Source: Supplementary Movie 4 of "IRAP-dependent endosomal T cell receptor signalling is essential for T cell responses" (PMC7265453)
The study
The authors ask where the TCR subunit CD3ζ is held inside T cells and whether the aminopeptidase IRAP, found on endosomes, affects TCR trafficking and signalling. They use human Jurkat T cells with or without IRAP, and mouse T cells.

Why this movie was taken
To follow CD3ζ in live cells as a T cell meets an antigen-presenting cell; contact between them can form an immune synapse. Raji B cells loaded with the superantigen SEE were seeded in a chamber, and IRAP-knockout Jurkat cells expressing a GFP-tagged CD3ζ reporter were added under the microscope. Green is CD3ζ-GFP, expressed by the Jurkat cells. Blue is CellTrace Violet, a dye labelling both Jurkat and Raji cells, so blue alone does not tell them apart. Single panel, Zeiss LSM 510. The printed clock (h:min) runs from 00:00 to 00:22 over 23 frames, about one per minute. No scale is given. Movie 3 shows the same condition; Movies 1 and 2 appear to be the wild-type comparison.

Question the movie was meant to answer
Where is CD3ζ in an IRAP-knockout T cell in contact with a Raji cell, and does its distribution change over time?

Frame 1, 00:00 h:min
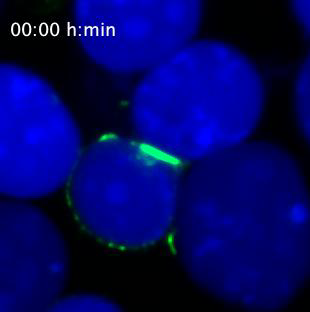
The IRAP-knockout Jurkat cell at the centre has already formed what looks like an immune synapse, so the build-up of this contact happened before the clock started. CD3ζ is the TCR subunit that carries most of the complex's signalling motifs: Lck phosphorylates them and ZAP-70 then docks. In T cells generally, the receptor cycles between the plasma membrane and endosomes, and the endosomal pool can be delivered to the synapse. SEE bridges MHC class II on a Raji cell to the Jurkat TCR, triggering it without a specific peptide. The experiment asks whether, without IRAP on endosomes, CD3ζ is still held inside or shifts to the surface and synapse.

Here CD3ζ-GFP is concentrated in a flat, dense band against one GFP-negative neighbour, probably a Raji cell. The band is saturated, so further enrichment could be missed. Just behind it lie a distinct CD3ζ cluster and a surrounding haze, probably a small endosomal pool drawn toward the synapse, though folded or out-of-focus membrane could look similar. The rest of the cell's edge carries sparse CD3ζ puncta, with a brighter patch on the same side as the synapse and a short streak beside the large neighbour, perhaps a membrane protrusion or second contact. A faint CD3ζ spot also lies on the edge of the neighbour on the opposite side. The deeper interior shows little CD3ζ.

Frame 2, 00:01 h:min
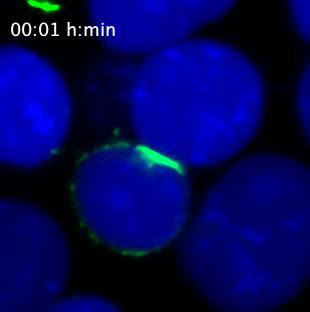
The IRAP-knockout Jurkat cell holds its synapse while the membrane and neighbours around it shift. CD3ζ stays packed against the same GFP-negative partner, which fits receptors retained by SEE–MHC engagement and the actin cytoskeleton. The band keeps nearly the same width, and the cluster and haze behind it persist. That fits a pool of endosomes near the synapse, but a tilted contact could give the same picture.

Elsewhere, the bright patch beside the synapse has become a thinner, longer stretch of CD3ζ along the membrane with a small bud above it, probably a fold or ruffle flattening or leaving the focal plane. The streak beside the large neighbour is gone, so it was not a stable second synapse. The cell on the opposite side has pulled away, and a CD3ζ spot now sits at its edge, perhaps a membrane tether or fragment from a Jurkat cell. A dense CD3ζ band has also appeared at the edge of the field, probably belonging to another Jurkat cell.

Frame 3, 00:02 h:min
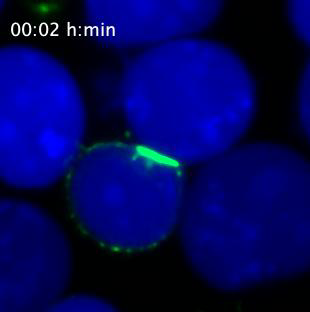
The IRAP-knockout Jurkat cell keeps its CD3ζ committed to the first synapse even as a second GFP-negative cell presses against it. The neighbour that had pulled away is now touching the Jurkat membrane, yet CD3ζ stays faint along that contact. The contact may be too new, the neighbour may present little SEE or not be a Raji cell, or the first synapse may already hold most of the available receptor. A short CD3ζ strand now reaches from the Jurkat edge to this neighbour, where the isolated spot had been, which favours a Jurkat protrusion or tether over a loose fragment.

At the synapse, the dense band persists. A short prong now stands out behind one end, while the cluster nearer the middle, present from the start, remains. These are probably endosomes or membrane folds close to the contact. The total signal just behind the band is no stronger than before, so the pool is not visibly growing, and one focal plane cannot show whether it is delivering receptor or taking it up. The deeper cytoplasm still shows little CD3ζ.

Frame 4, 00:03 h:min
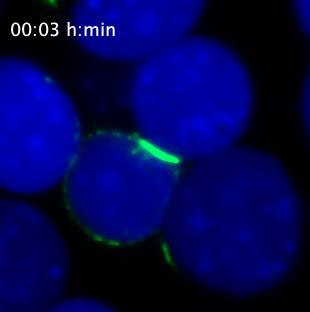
The IRAP-knockout Jurkat cell holds its synapse and still sends out thin CD3ζ-bearing membrane around its neighbours. The dense band now bows slightly into the Jurkat cell, following its partner's round surface, so receptors stay engaged as the contact bends. The prong behind the band has lasted another minute, making random noise unlikely, but it could still be an endosomal tubule or a membrane fold. The cluster beside it has weakened since 00:00.

The streak beside the large neighbour is back, so its earlier disappearance was weak evidence against a lasting structure: a protrusion moving in and out of the focal plane would explain both. The neighbour on the opposite side carries faint CD3ζ patches along its edge. One lies well beyond the contact, as a spot did at 00:00, so it need not come from the present contact. These may be Jurkat protrusions, membrane the neighbour has stripped off the Jurkat cell (trogocytosis), or its own weak CD3ζ-GFP if it is a Jurkat cell. The large neighbour also presses more broadly on the Jurkat cell, yet CD3ζ does not build up there.

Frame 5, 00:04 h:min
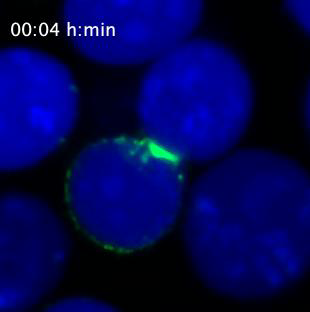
The IRAP-knockout Jurkat cell keeps its one synapse while its two side contacts let go. The dense CD3ζ band is now about a third shorter and somewhat thicker, wedge-shaped rather than a thin line. Actin flow and dynein are known to gather engaged TCR toward the synapse centre in other T cells (PMC6616304). Here, though, the partner's cross-section is also smaller than a minute ago, so the pair has probably tilted or shifted through the focal plane, which alone could shorten and thicken the band. More CD3ζ spots lie beside and behind the wide end, some in the cytoplasm. They could be receptor being internalised, endosomes arriving, or membrane folds now cut by the plane.

The two neighbours separate without leaving a CD3ζ-rich cap on the Jurkat cell, so neither contact had matured into a synapse in this plane. The neighbour on the opposite side keeps two CD3ζ spots across a clear gap, with no visible strand. This weakens the earlier tether reading and favours stripped Jurkat membrane or the neighbour's own weak expression.

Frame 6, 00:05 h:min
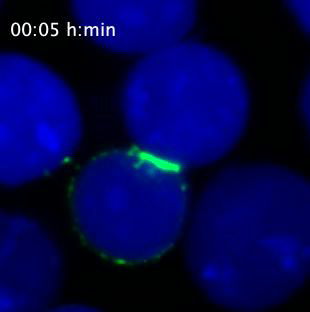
The IRAP-knockout Jurkat cell spreads its synapse out again: the CD3ζ wedge is back to a longer, even band along the same partner. This reversal within a minute weakens my suggestion that actin and dynein were compacting engaged receptor toward the centre. A contact that flexes or tilts through the focal plane explains both shapes better.

The scattered CD3ζ spots behind the band have given way to a fork at one end, with one arm at the membrane edge and one pointing into the cytoplasm, plus a faint haze behind the middle. The outer arm is probably a ruffle at the synapse rim; the inner arm could be an endosomal tubule or a fold. CD3ζ puncta remain around the rest of the membrane, including the far pole, so the synapse has not drawn in all surface receptor.

The neighbour on the opposite side has come close again, with a brighter CD3ζ spot facing the Jurkat cell and a fainter one in the gap. This makes a thin tether plausible again, though stripped membrane still fits.

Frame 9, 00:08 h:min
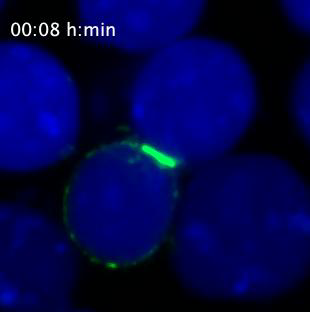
The IRAP-knockout Jurkat cell keeps its CD3ζ-rich synapse for three more minutes while membrane at the rim keeps remodelling. The outer arm of the fork swings outward along the partner's flank at 00:07, then is lost by 00:08, leaving a faint strand outside the cell. That speed fits an actin-driven ruffle or filopodium, though it could have left the focal plane. The inner arm has become a small CD3ζ spot, now apart from the band and inside the cell edge. This favours an endosome over a membrane fold, but does not show whether it is coming or going. The haze behind the band is weaker, so no growing intracellular pool is visible.

The large neighbour now presses along the Jurkat flank, which becomes more oval, again without a CD3ζ cap. The CD3ζ streak beside this neighbour returns at 00:07, as at 00:00 and 00:03, and is nearly gone at 00:08; such repeated returns fit a protrusion crossing the focal plane. The opposite neighbour's spots stay on its edge as it shifts, then dim, which favours transferred membrane over a tether. Puncta persist at the Jurkat far pole.

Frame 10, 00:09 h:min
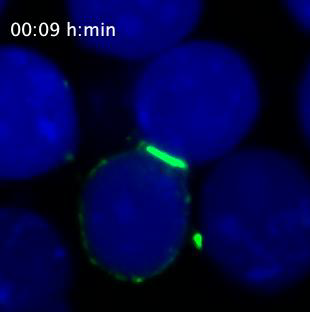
The IRAP-knockout Jurkat cell holds its synapse as its contact with the large neighbour opens. The CD3ζ band stays on the same partner as the pair shifts together, consistent with a firmly adhered contact. The spot behind the band is gone, leaving only faint haze. An endosome could have fused, moved or left the focal plane, so this is not evidence of delivery to the synapse.

A compact, very bright CD3ζ body now lies in the gap beside the large neighbour, where only a faint trace was visible a minute ago. It is far brighter than the nearby Jurkat membrane and has no visible connection to it. It is probably a protrusion tip or shed membrane entering the focal plane, perhaps related to the earlier streak; drifting debris is possible. New CD3ζ synthesis could not explain such a rapid appearance.

The opposite neighbour's two spots brighten again and move with its edge, so their earlier dimming was probably focal and they seem attached to that cell.

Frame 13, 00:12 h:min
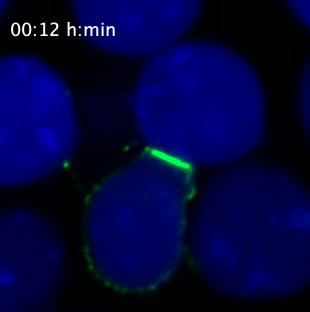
The IRAP-knockout Jurkat cell tapers toward its synapse and puts out new membrane at the rim, while CD3ζ stays locked on the same partner. From 00:09 to 00:12 the cell lengthens, its length-to-width ratio rising from about 1.2 to 1.4, and its free flank runs straight from a rounded body to a thinner CD3ζ band, as if stretched while engaged receptors and adhesion hold; active actin remodelling could do the same. The large neighbour touches the flank at 00:10, then parts again. A faint bulge at the rim on that side at 00:11 becomes a looped CD3ζ fold at 00:12, probably a ruffle or bleb. The haze behind the band is down to about a quarter of its level at 00:00, while CD3ζ puncta to the far pole keep their brightness. Bleaching therefore does not explain the loss; fusion, dispersal or a change of focus could.

The bright body is absent at 00:10 and returns dimmer at 00:11. At 00:12 a faint strand there runs into the Jurkat flank, favouring a Jurkat protrusion over debris. Faint dots now run from the opposite neighbour's brighter spot toward the Jurkat cell, reviving the tether reading I had discounted, perhaps with trogocytosis at its tip. Another CD3ζ spot lies just outside the synapse rim near the partner.

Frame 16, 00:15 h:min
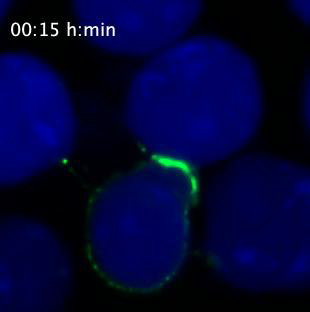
The IRAP-knockout Jurkat cell extends its CD3ζ-rich zone around the rim of the synapse. The loop at 00:12 fills out at 00:13 into a cytoplasm-filled lobe, so it was a bulge rather than a thin ruffle. By 00:14 its membrane is nearly as bright as the synapse and continuous with it; at 00:15 the side arm thins and partly separates from the main band. New synthesis is too slow to explain this. The summed CD3ζ of band plus lobe rises modestly at 00:14, then falls back by 00:15, so there is no lasting gain. That fits receptor redistributing along continuous membrane, or folding and focus, better than sustained delivery from endosomes, and no intracellular pool is visible behind the arm.

The arm faces the large neighbour across a dark gap, so a second synapse is not established; a thin, poorly dyed process from either neighbour could bridge it. At 00:15 a short CD3ζ line again leads from the Jurkat flank toward a haze where the bright body had been.

A beaded CD3ζ strand joins the opposite neighbour's spot to the Jurkat shoulder at 00:13–00:14, then fades, making a tether the best reading there. The spot by the synapse rim now lies close against the partner's edge. Surface puncta persist at the far pole.

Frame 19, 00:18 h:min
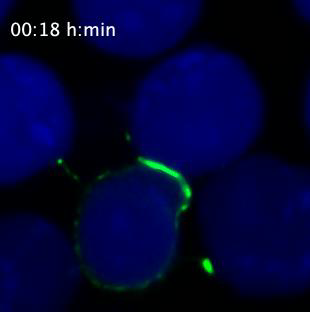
The IRAP-knockout Jurkat cell keeps its synapse and side lobe as one CD3ζ-rich membrane while its body shifts away from the large neighbour. The partial break in the arm closes by 00:17, then the bend dims again at 00:18, so that separation was probably focal or local thinning rather than receptor loss. The arm now hooks back to the notch at the cell body, where CD3ζ falls sharply to sparse puncta. This favours receptor held in the lobe by engagement or actin, though folded membrane could contribute. The cytoplasm behind still shows no distinct CD3ζ pool.

The bright body reappears at 00:16 where a haze lay at 00:15, and stays beside the large neighbour, which weakens free-drifting debris and favours anchored Jurkat membrane. A clearer CD3ζ strand leads from the opposite neighbour's spot toward the Jurkat shoulder, supporting the tether there.

On the synaptic partner itself, a CD3ζ spot that lay near the synapse rim at 00:15 is farther from it by 00:18, still at the partner's edge. T cells can deposit TCR-rich microvillus particles on cells presenting their antigen (PMC6128830), so this may be transferred membrane, or the tip of a Jurkat protrusion out of plane. Far-pole puncta remain.

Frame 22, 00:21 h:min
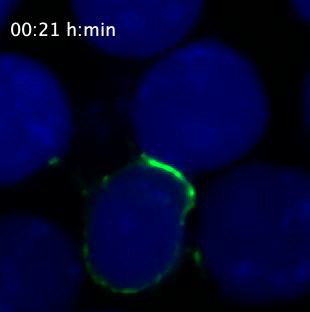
The IRAP-knockout Jurkat cell keeps its synapse while the side lobe smooths into the cell body. The bright hook at the notch is present at 00:19, but by 00:21 it has dimmed and straightened into a CD3ζ line tapering down the flank. The earlier sharp boundary was therefore probably partly folded membrane, which weakens my case for tight receptor confinement there. Some receptor may also be spreading along the flank. The main band stays dense, and no distinct CD3ζ pool appears in the cytoplasm behind it.

As the Jurkat body shifts back toward the large neighbour, its strand to the opposite neighbour breaks up into separate spots and then fades. The neighbour's spot becomes a short streak lying along its edge. A stretched tether that snapped, leaving Jurkat membrane behind, would fit, as would one leaving the focal plane. The spot on the synaptic partner's edge stays until 00:20 and is gone at 00:21.

The bright body dims stepwise, and from 00:20 a thin CD3ζ stalk joins it to the Jurkat flank, so it is most likely a protrusion of this cell. CD3ζ on the rest of the Jurkat membrane does not dim, so the protrusion is probably leaving the focal plane rather than bleaching. Far-pole puncta persist.

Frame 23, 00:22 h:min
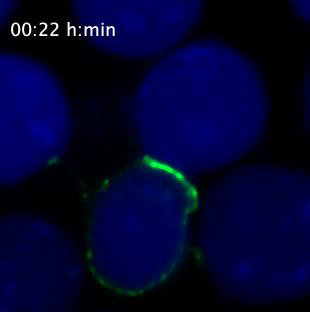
The IRAP-knockout Jurkat cell ends the movie with CD3ζ still packed at its synapse, while the side lobe bulges out again. The notch below the lobe has sharpened as the body shifts slightly further toward the large neighbour, so the smoothing at 00:21 was a passing flex, not the lobe being absorbed. CD3ζ still drops to a faint line below the notch, giving little support to my suggestion of spread along the flank.

Faint CD3ζ dots again lie between the opposite neighbour's streak and the Jurkat shoulder, so the tether probably left focus rather than snapped. The body beside the large neighbour dims further, still joined to the Jurkat flank by a thin stalk, as expected for a protrusion.

Over 22 minutes, CD3ζ stays mainly at the synapse, with sparse surface puncta to the far pole and no lasting, distinct internal pool. The band has thinned, and even with the lobe the synapse holds about a quarter less CD3ζ signal than at the start, while the rest of the membrane keeps its level. Other work found that IRAP-deficient Jurkat cells build up CD3ζ at the surface and supply their synapse mainly from the plasma membrane (PMC7606930). This cell fits that, but cannot show it alone.

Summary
SEE links MHC class II on a Raji cell to the Jurkat TCR, and the engaged receptors, including CD3ζ, gather at the contact as an immune synapse. The IRAP-knockout Jurkat cell already has one at 00:00: CD3ζ forms a dense band against one GFP-negative partner, probably a Raji cell. It keeps this partner to 00:22. Such stability fits receptor held by ligand and actin, though neither was imaged.

A CD3ζ cluster and haze lie behind the band, strongest at 00:00; they are probably endosomes or membrane folds, and are down to about a quarter by 00:12, while the far membrane keeps its signal. The band flexes at 00:04–00:05, probably by tilting through the focal plane, and later thins. From 00:11 a bulge grows at the synapse rim, and by 00:14 its membrane is rich in CD3ζ and continuous with the band. This arm flexes and changes in brightness but is still present at 00:22. Thin CD3ζ-bearing structures meanwhile come and go beside three neighbours, including the synaptic partner. Sparse CD3ζ puncta remain on the membrane to the far pole throughout.

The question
The movie answers partly. In this IRAP-knockout cell, CD3ζ is mainly at the synapse, with sparse surface puncta elsewhere and little in the cytoplasm (00:00, 00:03, 00:08, 00:15, 00:22). Its distribution does change: the signal behind the band fades (00:00–00:12), and the CD3ζ-rich zone extends around the rim (00:12–00:22) without a lasting net gain; synapse plus lobe end with about a quarter less signal than at 00:00. Early saturation hides part of that fall, and focus may contribute. Initial recruitment is not shown, because the synapse precedes the clock. In the companion movies that appear to be wild type, one cell keeps much of its CD3ζ in a compact internal mass beside its partner, and others have bands with puncta behind them. The contrast fits published work in which IRAP-deficient Jurkat cells accumulate CD3ζ at the surface and have a rather static synapse fed mainly from the plasma membrane (PMC7606930). Single cells in single planes cannot prove that cause, nor show here which route receptor took.

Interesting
1. CD3ζ fills the rim lobe but drops sharply at the notch (00:15, 00:22). The synapse may be spreading by redistributing receptor it already holds. Confidence is moderate for the extension and low for confinement, since folded membrane would look brighter. Z-stacks with a general membrane dye, plus FRAP, would test this.

2. A CD3ζ spot stays on the opposite neighbour's edge, with a strand or dots leading toward the Jurkat shoulder (00:15, 00:22), and another sits on the synaptic partner's edge away from the synapse (00:18–00:20). The body beside the large neighbour proves to be on a stalk from the Jurkat flank (00:20–00:22). The Jurkat cell may keep membrane tethers, perhaps losing TCR-rich membrane by trogocytosis, as other T cells do from microvilli (PMC6128830). Confidence is moderate for tethers and low for transfer. Raji cells could be labelled with a separate marker, imaged in 3D, then sorted and tested for CD3ζ-GFP.

3. Two neighbours press on the Jurkat cell without a CD3ζ cap forming (00:02–00:03, 00:08). One synapse may hold most available receptor, or these neighbours may be Jurkat cells or carry little SEE. In the companion knockout movie, a cell keeps a CD3ζ-rich patch at a second contact beside its synapse, so losing IRAP does not itself forbid one. Confidence is high for the absence in this plane and low for the cause. Uniquely labelled Raji cells with varied SEE doses would distinguish these.

